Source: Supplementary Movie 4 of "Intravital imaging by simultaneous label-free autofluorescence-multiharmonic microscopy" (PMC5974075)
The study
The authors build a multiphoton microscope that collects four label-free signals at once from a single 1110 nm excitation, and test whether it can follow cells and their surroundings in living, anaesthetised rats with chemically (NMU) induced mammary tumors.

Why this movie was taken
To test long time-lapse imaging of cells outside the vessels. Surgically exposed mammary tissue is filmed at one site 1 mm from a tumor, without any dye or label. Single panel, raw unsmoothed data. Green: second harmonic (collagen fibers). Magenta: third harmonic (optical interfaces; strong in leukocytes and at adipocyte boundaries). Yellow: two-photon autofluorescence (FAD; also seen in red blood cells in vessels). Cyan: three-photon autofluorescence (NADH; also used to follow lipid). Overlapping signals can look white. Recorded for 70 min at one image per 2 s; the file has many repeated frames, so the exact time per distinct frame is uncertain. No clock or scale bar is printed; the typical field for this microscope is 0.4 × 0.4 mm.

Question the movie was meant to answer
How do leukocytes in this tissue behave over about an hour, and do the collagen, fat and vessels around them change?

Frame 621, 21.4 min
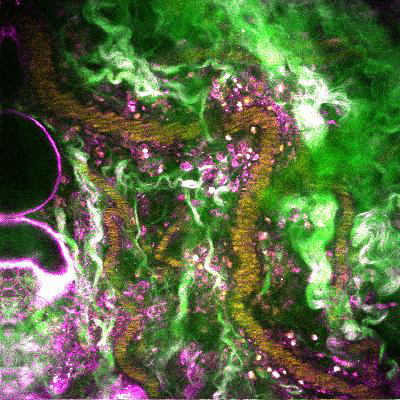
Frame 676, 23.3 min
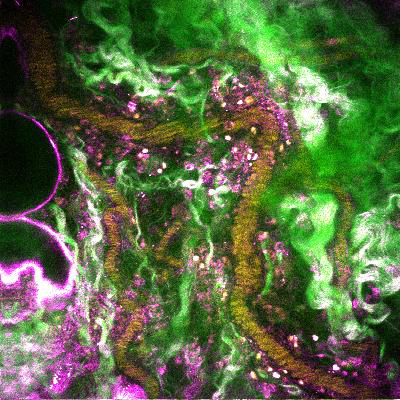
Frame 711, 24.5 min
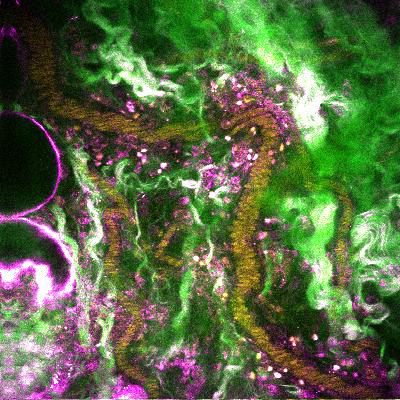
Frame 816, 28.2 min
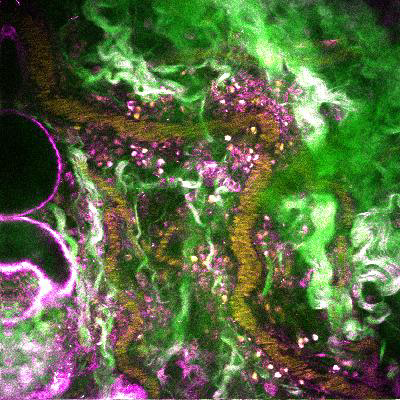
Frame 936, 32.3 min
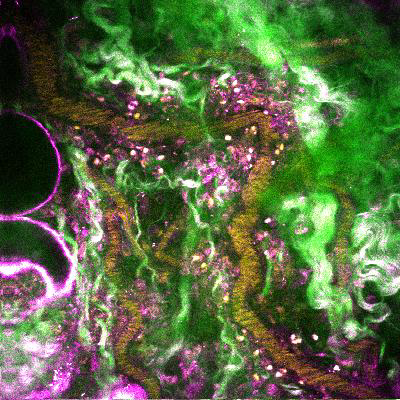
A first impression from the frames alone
Red-cell signal at the elbow is lost between two growing crowds, which may be one gathering centred on the vessel. The frames show red-cell autofluorescence at the elbow falling from about 21 min and becoming absent by 60 min, while dense crowds grow on both sides of it. Striping persists in the long vessel. The notes treat the crowds as separate. Inference: they could be two cuts through one three-dimensional perivascular gathering whose focus is the elbow wall, such as a leak, a damaged endothelial patch, or a plug. Covering by cells or tilt of the vessel out of plane remains the simpler explanation for the lost signal.

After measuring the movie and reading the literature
A vessel bend thins between two leukocyte crowds
In one rat, about 25 micrometres of a small vessel thins to a broken thread of red-cell signal over 45 minutes while white cells gather on both sides, but the film cannot tell whether the vessel left the imaged slice, was narrowed, or was blocked.

What cannot be tested comes first: this is one optical slice, without depth, plasma dye or platelet label, so the cause of the change stays open. One bend in one animal was seen.

The bend does fade. For 25 minutes the elbow is full of red-cell signal; then a stretch about 25 um long falls from about 0.75 of its pixels to 0.07, with a partial return at 45-57 min. It narrows first, mainly from the inner side, to a curved thread. It does not vanish wholly: the paper's clean autofluorescence image from the end of the recording still shows a thin remnant. The lower limb stays filled, but the change is not strictly local, because the vessel just upstream also narrows.

The proposed single gathering centred on the elbow wall is not supported. Along the path between the crowds, cells are sparsest at the elbow throughout, 0.04 at the end between values near 0.8. Density near the elbow does rise, from 0.02 to 0.15, and the inner crowd grows towards it, so a bridge outside the slice remains possible. Covering by cells fits poorly, as the blue signal does not fall.

A plug is less secure to dismiss than I first wrote. Blood in the lower limb keeps changing between frames 8 s apart (correlation 0.06 against 0.71 for nearby cells), but just upstream of the break the pattern becomes more persistent, 0.01 rising to 0.46. Small vessels near the elbow might feed the lower limb, and no known stalled blood was available to prove that the test detects it.

Two readings remain close. The bend may have moved out of the slice as tissue deformed (about 0.42): tissue shifts unevenly, and a left-hand vessel also develops a faint gap. Or it was truly narrowed (about 0.36): flank cells barely move, and both gaps, 2 of 2, lie beside cell-rich tissue at the end. Against a simple crowding rule, another crowd grows beside an unchanged stretch of the left vessel. I withdraw my earlier claim that the crowd beside the left gap shrank.

The paper shows the thinned bend in Fig. 4b and Supp. Fig. 7a but does not discuss it in what I read. Venule exit hotspots and tissue disruption by swarms are known. No independent movie repeats this (0 of 2). Interest is modest.

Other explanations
(1) True narrowing by swelling or crowding, about 0.36. For: one-sided inner-edge advance, curved thread, still flank cells, and 2 of 2 vessel gaps lie beside cell-speckled tissue at the end. Against: another crowd near the left vessel (218,90) grows 0.16 to 0.53 while the adjacent rows 235-245 keep width. No wall label; cause untested. (2) Plug or slowed blood, about 0.12. For: dim body beside the thread; in the inner bend just upstream, lag correlation rises from 0.01 to 0.46 then 0.31 (raw 0.13 to 0.70 to 0.41), which slowing or static cells in the box could give. Against: lower stump 0.06 in the last 10 min versus cells 0.71. But the stump streak angle turns from +8.6 to -6.6 degrees, Supp. Fig. 7a shows a short vessel above the elbow and another to its right, which might join it, and there is no stalled-blood positive control. So flow at the stump does not exclude a plug. (3) Covering by cells, about 0.04: magenta at the elbow rises 0 to 0.16, but blue does not fall and flank cells stay bright. (4) One gathering focused on the elbow wall, about 0.06. Against: along 1 path in-plane density is lowest at the elbow (0.01 to 0.04, between ends of about 0.8). For: density within 10 px of the elbow rises 0.02 to 0.15 and one growth peak is close (161,251; 0.14 to 0.58). Bridge out of plane and leak: untestable.

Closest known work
Nearest opened: PMC9672103 (keyword passages), neutrophil exit hotspots on 20-40 um venules near mast cells. Same: focal gathering around venules. Differs: TNF-treated cremaster or ear; no lumen loss in passages read. PMC7372224 (opened, keyword passages): swarms disrupt tissue in zebrafish; no venule narrowing found there. PMC5974075 (source, opened): same clusters, vessel change undescribed. PMC7880241 (opened): later microscope account, no swarm passage. PMC8298094 and PMC5976979: abstracts only. Left as new: only that a venule bend thins between two growing crowds, in one animal, cause unknown.

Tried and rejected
Withdrawn from my first report: (a) loss of the left vessel over rows 275-305; the fixed window missed the vessel, and following it shows row 305 persists (109 to 71, x about 130-134) while rows 275-290 fade, row 285 being dim from the start; (b) that the crowd beside that gap was shrinking (0.22 to 0.13): the box mixes in other bright tissue, and Supp. Fig. 7a shows cells there; (c) no red-cell pile-up, never measured; (d) complete loss at the elbow. Also tested: whole-frame drift or bleaching as sole cause, rejected; linked frame-to-frame fluctuations, none (r 0.01-0.07, weak test). First registration script failed and was rerun. Some automatic widths failed against green collagen. Searches for swarms compressing or occluding venules found no match.

